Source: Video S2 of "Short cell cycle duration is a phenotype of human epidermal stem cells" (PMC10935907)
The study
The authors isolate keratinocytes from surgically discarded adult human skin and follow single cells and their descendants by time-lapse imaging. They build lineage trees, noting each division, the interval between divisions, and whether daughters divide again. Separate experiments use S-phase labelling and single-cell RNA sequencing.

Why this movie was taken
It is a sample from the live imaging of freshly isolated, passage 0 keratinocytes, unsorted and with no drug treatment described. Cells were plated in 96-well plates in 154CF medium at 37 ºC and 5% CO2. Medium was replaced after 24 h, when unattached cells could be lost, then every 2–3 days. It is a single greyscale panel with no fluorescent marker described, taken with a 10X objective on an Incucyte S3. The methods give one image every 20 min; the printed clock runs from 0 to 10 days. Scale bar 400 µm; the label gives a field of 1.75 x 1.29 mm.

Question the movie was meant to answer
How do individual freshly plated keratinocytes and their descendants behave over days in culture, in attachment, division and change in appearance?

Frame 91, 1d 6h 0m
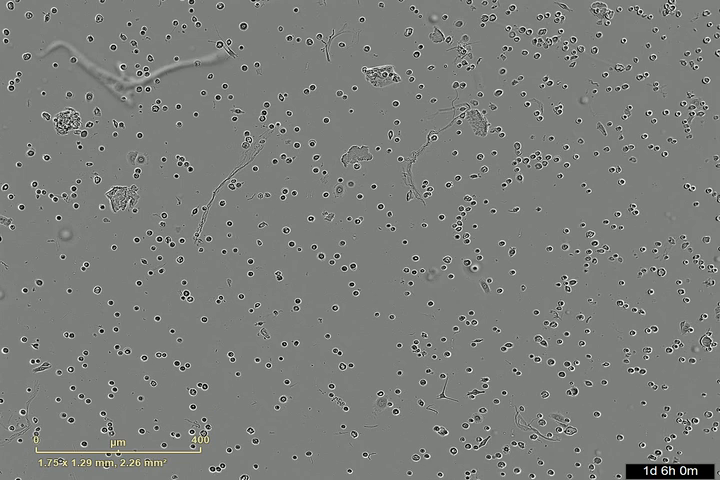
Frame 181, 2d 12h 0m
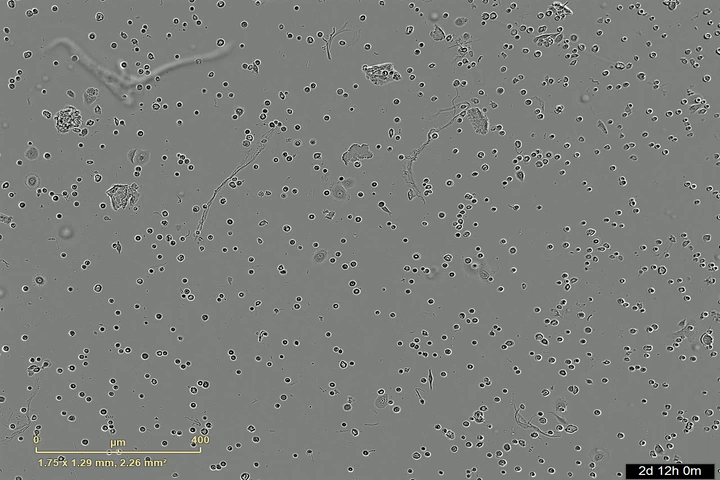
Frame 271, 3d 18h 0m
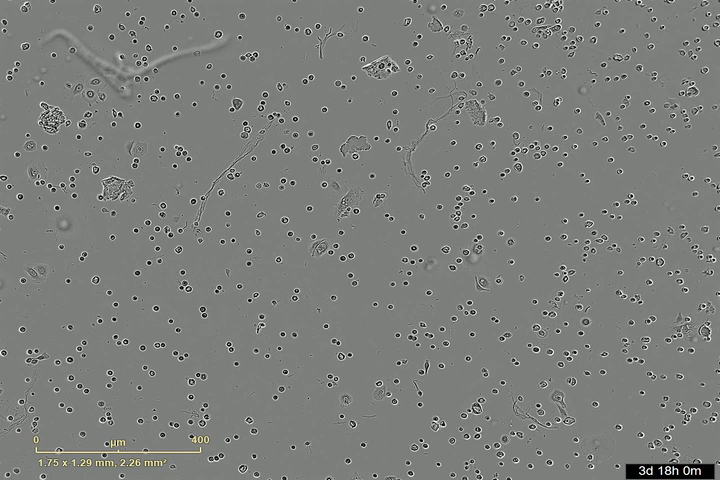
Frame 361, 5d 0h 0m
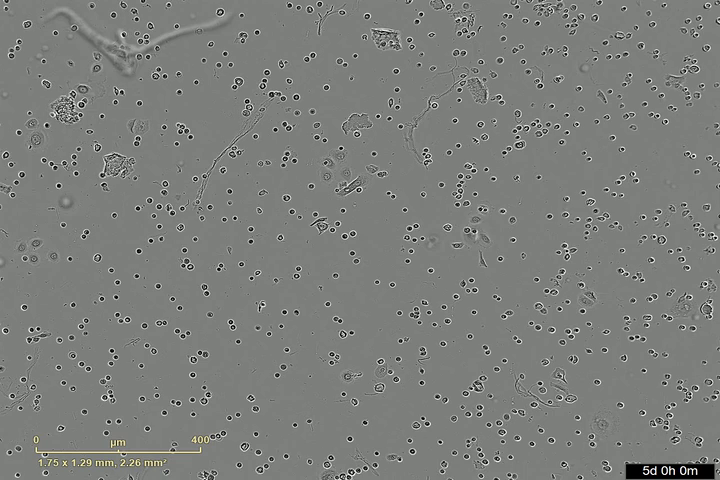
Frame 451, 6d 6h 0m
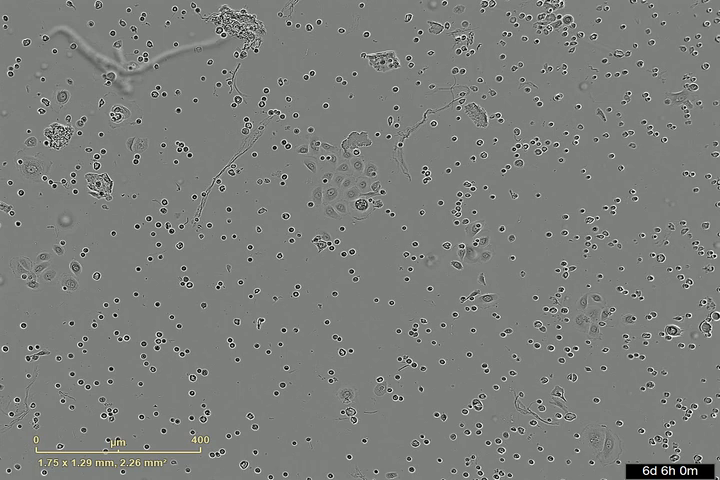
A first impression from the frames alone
A cell that looks dormant for about four days swells and divides before it spreads, then founds a productive family. Seen: one sphere stays unspread, swells in place to about 25 µm, splits at about 4d 8h while still round, and only then flattens. Its daughters divide within a few hours of each other on day 5 and the family has seven or eight cells by 6d 6h. Established: normal keratinocytes generally need adhesion and spreading to proliferate, and suspension promotes their differentiation. Inference: growth and S phase may have proceeded with a very small contact area, so part of the round population could be a reversible latent reserve and not only dead or differentiated cells. It is a single clear case.

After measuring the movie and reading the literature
Skin cell divides while still a compact disc
One of three traced skin cells sat unchanged for about two days after plating, enlarged for about two more, and divided while still a compact disc with no detectable spreading edge, and its daughters then divided at the pace the paper reports for expanding colonies.

The tests that would settle the central claim, contact area, S phase and markers, cannot be run on this 10X movie. What follows is what can be seen.

Most bodies in this field are small round cells that never change. One on the right does. Its dark core stays near 9 µm for two days. At about 2d3h it changes from an eccentric crescent to a centred disc, and over 52 h it enlarges in place while a neighbour keeps a constant size. Its interior becomes uniform at 4d7h20 and a cleft appears at 4d8h. The pair stays in one disc and turns. The daughters divide about 17 and 20 h later, giving seven or eight cells by 6d3h-6d6h and a dividing sheet by day 10, perhaps merged with other families.

The event is real, but the title overstates the wait: quiet for two days, not four. Whether the cell was 'unspread' is open. Against: core contrast halved as it widened, integrated contrast was flat for the last 40 h, and a dim halo brightened at mitosis. I infer a compact dome or disc, not a full sphere. For: with neighbours masked, no signal before mitosis extended beyond its mitotic outline, whereas the same test showed the left founder's protrusions. Its edge, 22-23 µm, was no wider than its mitotic body, 24.4 µm. A lamella too thin for this resolution is not excluded.

Growth is probable. Target and left founder go from 11.7 µm to mitotic bodies of 23-24 µm, about eightfold in volume if both are spheres.

It is 1 of 3 founders traced. The left founder had protrusions before dividing near 3d0h, and the Video S1 founder was broadly flattened. A ringed cell swelled and never divided. Of 477 compact bodies at day 1, 18 enlarged; of the ten largest inspected, only this one is seen to found a family in place. A large latent reserve is not supported; a rare late starter is.

The paper plots the long wait, about 96 h in its example expanding founder, and a 19 h median cycle afterwards, but does not discuss founder shape or size; Figs 1-4 add nothing on it. Published work links restricted spreading to less proliferation and more differentiation at 24 h. What is left is one suggestive case.

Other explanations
1. Growth and S phase with a truly tiny contact area (the first reader's reading). For: no signal beyond the mitotic outline, unlike the left founder; edge no wider than the mitotic body. Against: pre-mitotic contrast and halo resemble the flattened left founder more than its mitotic sphere. The deciding test, contact imaging, cannot be run here. About 25%.
2. Two touching cells from the start. Against: one body with one central spot for two days, uniform interior at 4d7h20, then a cleft. About 1%.
3. Focus or settling only. The first size jump at 48-56 h may be partly optical: a neighbour also changed from crescent to oval at about 1d13h, its integrated contrast rising from 3.7 to 5.7. It cannot explain later growth and division. About 5% as the whole account.
4. Degenerative swelling. A ringed cell swelled to about 15 µm by 32-40 h, stalled and never divided, so swelling alone does not mark a founder. Excluded for this cell by its division.
5. A lamella too thin to detect at 10X. Not excluded; would fit the best explanation. The would-refute test, higher magnification, is not available.

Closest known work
Nearest: PMC10935907 (opened), the source; it plots the delay to first division and short later cycles, but not founder shape or size.
PMC9810539 (opened, passages): says small islands inhibit keratinocyte proliferation, and cells on 20 µm islands express more involucrin and TGM1 than on 50 µm islands at 24 h. Same theme; there spreading was imposed, read at 24 h, without lineages. Here one cell with an edge of about 23 µm divided and founded a family.
PMC6336537 (opened, passages): most differentiated cells stay round and small at 24 h, some spread cells differentiate too; no late division of round cells in the passages read.
PMC6904747 (opened, passages): cites Tate 2015, 'Rotation is the primary motion of paired human epidermal keratinocytes', so the turning pair is known by title; that paper was not opened.
PMC4110749 (abstract only): only a minority of human ES cells divide after plating.
Left as new: one timed example of a fresh adult keratinocyte enlarging and dividing as a compact disc. Ten searches found no such track; older keratinocyte papers may lie outside the open collection.

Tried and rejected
Repeated frames: no successive kept frames differ by less than 0.3 grey levels. Stage drift up to about 30 px was corrected. The first size tracker misplaced the centre on frames 289, 299 and 311, so sizes were remeasured with a core mask and a radial fit; failed fits (303, 305, several left-founder frames, Video S1 frame 287) were not used. A whole-footprint mask failed for the target because neighbours merged with it; the masked-ring test replaced it. In Video S1 that test was inconclusive as a before-and-after comparison, since an adjoining cell puts the mitotic body off centre. Falling contrast alone was rejected as proof of flattening. The main colony's founder could not be followed cleanly through debris and was not counted. The census is approximate: linking within 3 px, and the left founder, already enlarging, was not among its hits.

